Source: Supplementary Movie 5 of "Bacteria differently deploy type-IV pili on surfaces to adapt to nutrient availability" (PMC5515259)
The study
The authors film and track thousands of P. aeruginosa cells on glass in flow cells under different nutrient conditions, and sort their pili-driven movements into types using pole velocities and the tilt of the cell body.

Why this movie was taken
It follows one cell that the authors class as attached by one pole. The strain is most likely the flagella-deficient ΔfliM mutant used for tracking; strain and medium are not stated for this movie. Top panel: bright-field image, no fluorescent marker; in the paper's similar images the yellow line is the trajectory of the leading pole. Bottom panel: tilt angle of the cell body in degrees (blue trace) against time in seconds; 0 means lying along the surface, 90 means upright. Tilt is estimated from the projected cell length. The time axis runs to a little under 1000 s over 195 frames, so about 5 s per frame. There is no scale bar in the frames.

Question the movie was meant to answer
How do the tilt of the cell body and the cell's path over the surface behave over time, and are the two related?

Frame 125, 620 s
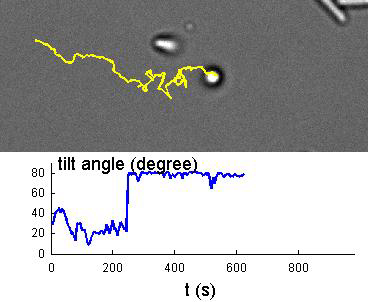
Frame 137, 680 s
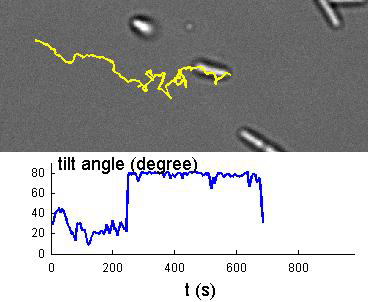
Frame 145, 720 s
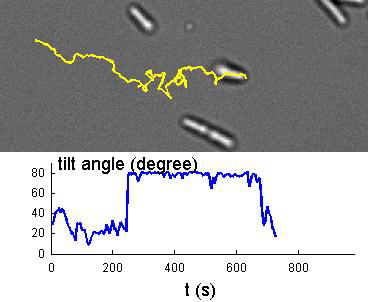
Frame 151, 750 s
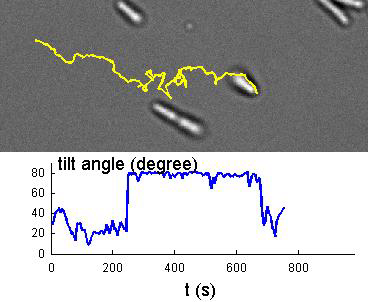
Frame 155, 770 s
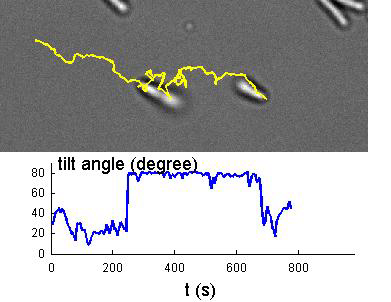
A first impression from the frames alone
A small steady lean, rather than standing itself, may separate wandering from directed upright walking. Frames: before about 500 s the tilt trace sits mostly at its ceiling near 80° and the path zigzags with little net gain. After the tip-over at 510-520 s the trace settles slightly lower (about 76-79°), the body visibly lags behind the pole at 580-605 s, and the cell advances about one body length without zigzag. In the second near-upright episode (about 70-75°, 825-895 s) the body again trails behind the pole and the run is directed. Inference: upright walking could have two regimes. A near-vertical rod may let pili on any side of the pole pull, whereas a lean of a few degrees may keep one sector of the pole, and its pili, facing the surface ahead. This would explain why tilt and path look only loosely related: the useful variable would be lean direction, not tilt size. Alternatively, motion causes the lean by drag.

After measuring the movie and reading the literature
Leaning upright bacterium walks straighter, cause not shown
In one film, one bacterium standing with a clear lean moved more directly in a single episode than when it stood nearly vertical, but smaller leans did not separate straight from wandering paths.

The tests this idea needs came out against it or could not be run. Small lean did not predict path straightness; lean first or motion first could not be told at 5 s sampling; and pili are not visible.

A Pseudomonas cell held by one pole stands at about 245 s, walks upright to about 675 s, lies down, and half-stands again at about 825-905 s. The first reader proposed that a small lean separates wandering from directed upright walking. Everything below is one tracked cell, with two upright episodes, and one neighbour.

The difference in path is partly there. Tracking the body rather than the drawn line, net over path is 0.27 for frames 51-101, 0.61 for 108-126 and 0.83 for 166-182; visibly elongated bodies rise from 8% to 42% to 100% of frames. The raised end tends to trail. But the early walk also gains more than one body length, and its best windows reach 0.57, close to the later run.

The tilt shift in the first episode is 80.0 to 78.3 degrees, about two screen pixels, against an SD of 1.6. Leaning stretches at 102-107 and 127-135 are crooked (0.12, 0.32). Frames 60-68 are round yet straight (0.80). Over ten windows the rank correlation is 0.07, so neither two regimes nor a smooth trend is shown near vertical. The 108-126 run has P 0.02 under shuffled turns, about 0.08 allowing for choice of window, and a neighbour comes within about 27 px during it. Only the single 70-degree episode stands out (P about 5e-5, same simple null).

The neighbour moves held end first while upright (cosine 0.58, 20 steps). Its straightness does not rise with lean: 0.64 when near-upright (frames 70-85), and 0.73, 0.51 and 0.57 in three more tilted stretches (net over path). The two cells' mean leans differ in direction, weak evidence against flow alone. Drag looks too weak (inference). Four other movies showed no near-vertical cell in the sampled frames.

The source paper already says that tilt near 90 degrees goes with shorter persistence, and plots this cell. PMC11125545 links pili distribution, orientation and persistence in a model. What is left as new is lean direction as a predictor, and this movie does not establish it. The plain reading is a towed, tilted cell in one episode and scatter elsewhere.

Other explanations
1) Lean direction selects which pili pull (the reader's idea), about 15%. For: held pole leads in the leaning phases; in frames 51-101 lean before a step gives 0.15 against a shift mean of -0.01, p 0.04. Against: lean after the step is -0.29, and a lean change itself moves the body centre, so this contrast can be geometric; the drawn-pole vector gives -0.07; in 108-126 and 166-182 lean adds nothing clear beyond mean heading (p 0.15, 0.09).
2) Drag from motion, under 5%. At about 3 px per 5 s the estimated torque is below thermal energy (inference, assuming about 0.065 um per pixel). Fast slips between frames are not excluded.
3) Channel flow, about 5%. The two cells' mean leans differ in frames 69-89: tracked (-0.63, +0.72), neighbour (+0.33, -0.51). This weighs against flow alone only weakly: SDs are 0.3-0.8 px and the vectors carry optical bias.
4) Projected length is insensitive near vertical: explains why the 80-to-78 shift cannot carry the claim, not the 70-degree episode.
5) The neighbour: centres come within about 27 px at frame 114, bodies nearly touching, during the 108-126 run. Contact influence cannot be excluded.

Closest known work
Nearest, opened: PMC5515259 (source) has the same cell and the statement that tilt near 90 degrees goes with lower persistence. Left over here: the lean vector and the straightness of sub-stretches, which gave no established result.
PMC11125545 (opened in passages): 3D pili model against tracking; walking has low persistence; surface orientation, hence persistence, may be controlled by pili distribution; out-of-plane motion called hard to resolve. No lean threshold within walking in the passages read.
PMC6787227 (opened in passages): wide pili angles trap cells vertical; says it cannot capture upright walking.
PMC5385500 (opened in passages): polarised pili give persistent motion, wide spread gives diffusive or trapped motion; 2D, no tilt.
PMC3072661 (Conrad 2011) could not be opened; Gibiansky 2010 known only from citations. Either could hold relevant data.

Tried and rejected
First segmentation merged the touching neighbour and lost 75 frames; discarded. I withdraw my earlier statement that the tilt trace hides visible leans at frames 103 and 127: the drawn trace at frame 103 already reads about 69, and my interpolation runs about one frame early, so the mismatches in a check are not evidence. The halo lean has an offset in the upright cell (-0.83, +0.47); I removed the phase-I median, which could also remove a true steady lean. Halo direction agreed in sign with the drawn pole in 82% of frames at low tilt but 68% at high tilt, so near-vertical nulls are weak. After that correction the mean phase-I lean points against the held-pole-first rule (cosine -0.9 with net motion), though that residual is small by construction. Lags -3 to 3 are all correlated in the directed phases, so order is unresolved. Particle position was steady to about 1 px late in the movie.

